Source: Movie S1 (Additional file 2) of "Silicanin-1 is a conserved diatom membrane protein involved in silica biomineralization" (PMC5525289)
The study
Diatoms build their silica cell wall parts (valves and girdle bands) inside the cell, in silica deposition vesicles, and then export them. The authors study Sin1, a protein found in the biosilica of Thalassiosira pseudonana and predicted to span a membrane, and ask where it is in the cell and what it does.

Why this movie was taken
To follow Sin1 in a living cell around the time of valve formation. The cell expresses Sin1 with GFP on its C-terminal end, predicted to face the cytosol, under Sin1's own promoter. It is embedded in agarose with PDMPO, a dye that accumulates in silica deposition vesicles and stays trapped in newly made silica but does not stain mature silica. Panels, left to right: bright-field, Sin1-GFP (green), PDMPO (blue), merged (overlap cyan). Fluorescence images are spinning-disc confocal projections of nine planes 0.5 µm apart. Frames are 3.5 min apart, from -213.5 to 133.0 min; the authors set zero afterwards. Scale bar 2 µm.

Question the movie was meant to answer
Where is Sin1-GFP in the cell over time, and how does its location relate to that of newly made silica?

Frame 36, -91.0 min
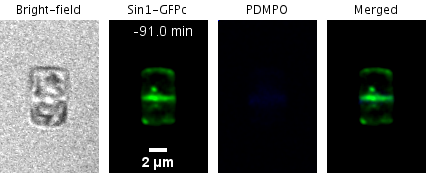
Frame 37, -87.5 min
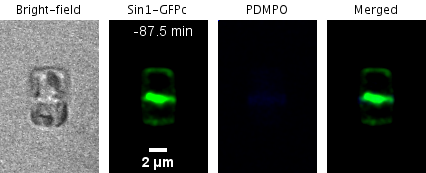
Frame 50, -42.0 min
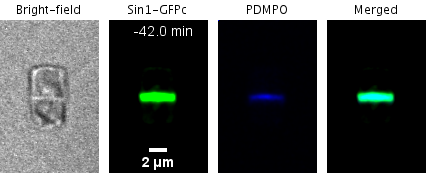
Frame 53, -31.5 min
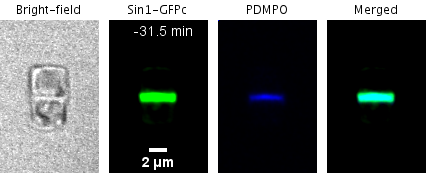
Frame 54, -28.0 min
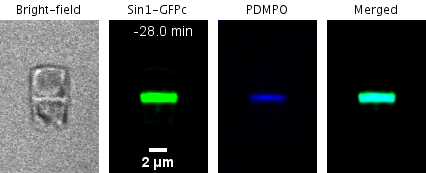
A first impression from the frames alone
Surface Sin1 is almost emptied into the valve-forming plate, then returns within minutes. Seen: Sin1 outlines the cell until about -91 min, dims at -87.5 min as the division plane fills, is nearly undetectable from about -66 to 3.5 min, and is back around both daughters by 14 min, while PDMPO stays at the plane. The return excludes bleaching as the main cause of the earlier loss. Inference: one membrane pool passes reversibly from plasma membrane to SDV and back, so the surface could act as a store for the SDV. Near-complete depletion is more than expected if the plate were filled only by new synthesis. New synthesis combined with surface degradation could still look similar.

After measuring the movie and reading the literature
Surface silica protein halves during wall building, then returns
While a dividing diatom builds its new silica wall plates, a silica-related membrane protein fades from the cell surface to about half, not to nothing as the movie suggests, and it jumps back within minutes around the time the plates are released; the paper already plots this.

First, what could not be tested. No movie traces individual Sin1 molecules, blocks synthesis, marks the membrane independently or provides raw stacks. Whether surface Sin1 enters the silica deposition vesicle (SDV) is therefore open.

What is seen: a dividing diatom builds two valves back to back in SDVs. As the plate between the daughters fills, Sin1-GFP on the old surface fades; later it returns in a step. This holds in 2 of 2 independent cells (S1, S2) and in the authors' four-cell average, which probably includes S1. S3 is the S1 cell again. In S1 the upper daughter returns at 7.0 min and the lower at 10.5 min; in S2 both return in the same frame. In S1 one image shows one daughter bright and the other dark, which excludes a frame-wide gain or focus change.

The 'almost emptied' claim holds in only 1 of 2 cells. S1 end walls drop to 7-10% of their start, but its dark level is cut to exactly zero and its plate saturates. S2 keeps its dark level, and its end walls stay at 52% and side walls at about 40%. The background-corrected average in Fig. 5a goes from about 0.41 to 0.21 and back to 0.43. Clipping is the likely cause of the difference. Against this, a Fig. 3 still of a cell with a bright plate also shows no obvious rim, S2's display linearity is unknown, and spill from the plate could inflate the residual.

What is inferred: in Fig. 5a the plate gains about 0.83 while the total rises about 0.45 and the surface region loses about 0.20 (by eye). Near-complete depletion cannot therefore be used against new synthesis. Before -70 min losses elsewhere match more of the gain; later the net rise does. Early transfer from the surface would do this, but so would surface turnover with new protein sent only to the SDV. By the authors' figure only about 25% of SDV Sin1 returns to the surface and part is degraded, so a simple reversible pool is not supported.

The paper plots the cycle and explains the return by membrane fusion. A 2024 cryo-tomography paper already proposes a plasma membrane-to-SDV route for Sin1, and a 2023 paper treats SDV-to-surface exchange as known. What remains new is only the early/late split, an unproven reading of a published curve.

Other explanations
1. Display clipping makes a half-loss look like emptying. For: zero-SD floor in S1, rim still visible in S2, Fig. 5a at about half. Untested: raw S1 stack not available. 0.9.
2. Bleaching as main cause. Against: total rises during the loss and the surface returns to or above its start. 0.03.
3. Frame-wide gain, contrast or focus change. Against: in frame 64 the upper daughter is bright and the lower dark in one image; raw data agree. 0.02.
4. Surface Sin1 turned over while newly made Sin1 goes only to the SDV. For: total rises about 0.45, and the authors infer proteolysis at exocytosis. Against: no dip in the total, though synthesis could hide it. Not excluded, 0.4.
5. Dilution of surface protein by new cleavage membrane. For: cleavage adds surface just before. Against: loss goes on after -91 min, when the authors judge cytokinesis just completed. No other membrane marker exists to test it. 0.15 as a contributor.
6. Part of the 'cytoplasm' trace is surface membrane above and below the cell. For: in S2 the centre falls to 0.32 and 0.39 of its start, and lower centre follows lower side at rho 0.96. Against: upper pair only rho 0.54, and frame-to-frame changes hardly correlate (0.02, 0.33). 0.4; the surface share would then be at most about 46%.

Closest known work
Nearest for the observation: PMC5525289 (source, opened), same loss and return plotted.
Nearest for the idea: PMC11385223 (opened), cryo-tomography; finds SDV growth largely or entirely independent of vesicle delivery and proposes that Sin1 vesicles first fuse with the plasma membrane and Sin1 is then shuttled into the SDV at contact sites. Differs: rests on EM; passages read do not use surface fading.
PMC9886994 (opened): proximal SDV membrane becomes the new plasma membrane, distal membranes discarded; cites 'rapid exchange of SDV proteins with the plasma membrane' from the source paper and Yee et al. 2020 (not found in the open search, not read). Same return direction; differs on membrane fate.
PMC5647440 (opened in part): SDV-associated SAP proteins with GFP; no plasma-membrane match found.
PMC6599040 (opened in part): Sin1 knockout; no plasma-membrane passage found.
PMC3979144 (opened): in plants endocytosed surface proteins reach the division plane; general precedent only.
Left as new: only the by-eye split of Fig. 5a into an early phase with more redistribution and a late phase with more net increase. It is an inference, not a new observation.

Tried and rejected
Display total as a conservation test: rejected for saturation and clipping (a check versus).
First 'end top' window missed the upper rim; replaced by fixed windows in a check.
A check used a background patch that caught bright border pixels and gave negative values; discarded and redone in a check with an empty-box check.
Automatic plane finding failed in some frames (S1 2, 34, 35; several in S2), so steps in a check at S1 frames 2, 3, 34, 36 and S2 frames 7, 8, 74-75, 79-82 are ignored or unproven.
S3 as a replicate: rejected, same cell.
Asynchronous valve release as a separate finding: 1 of 2 cells (S1 one frame apart, S2 same frame); not pursued.

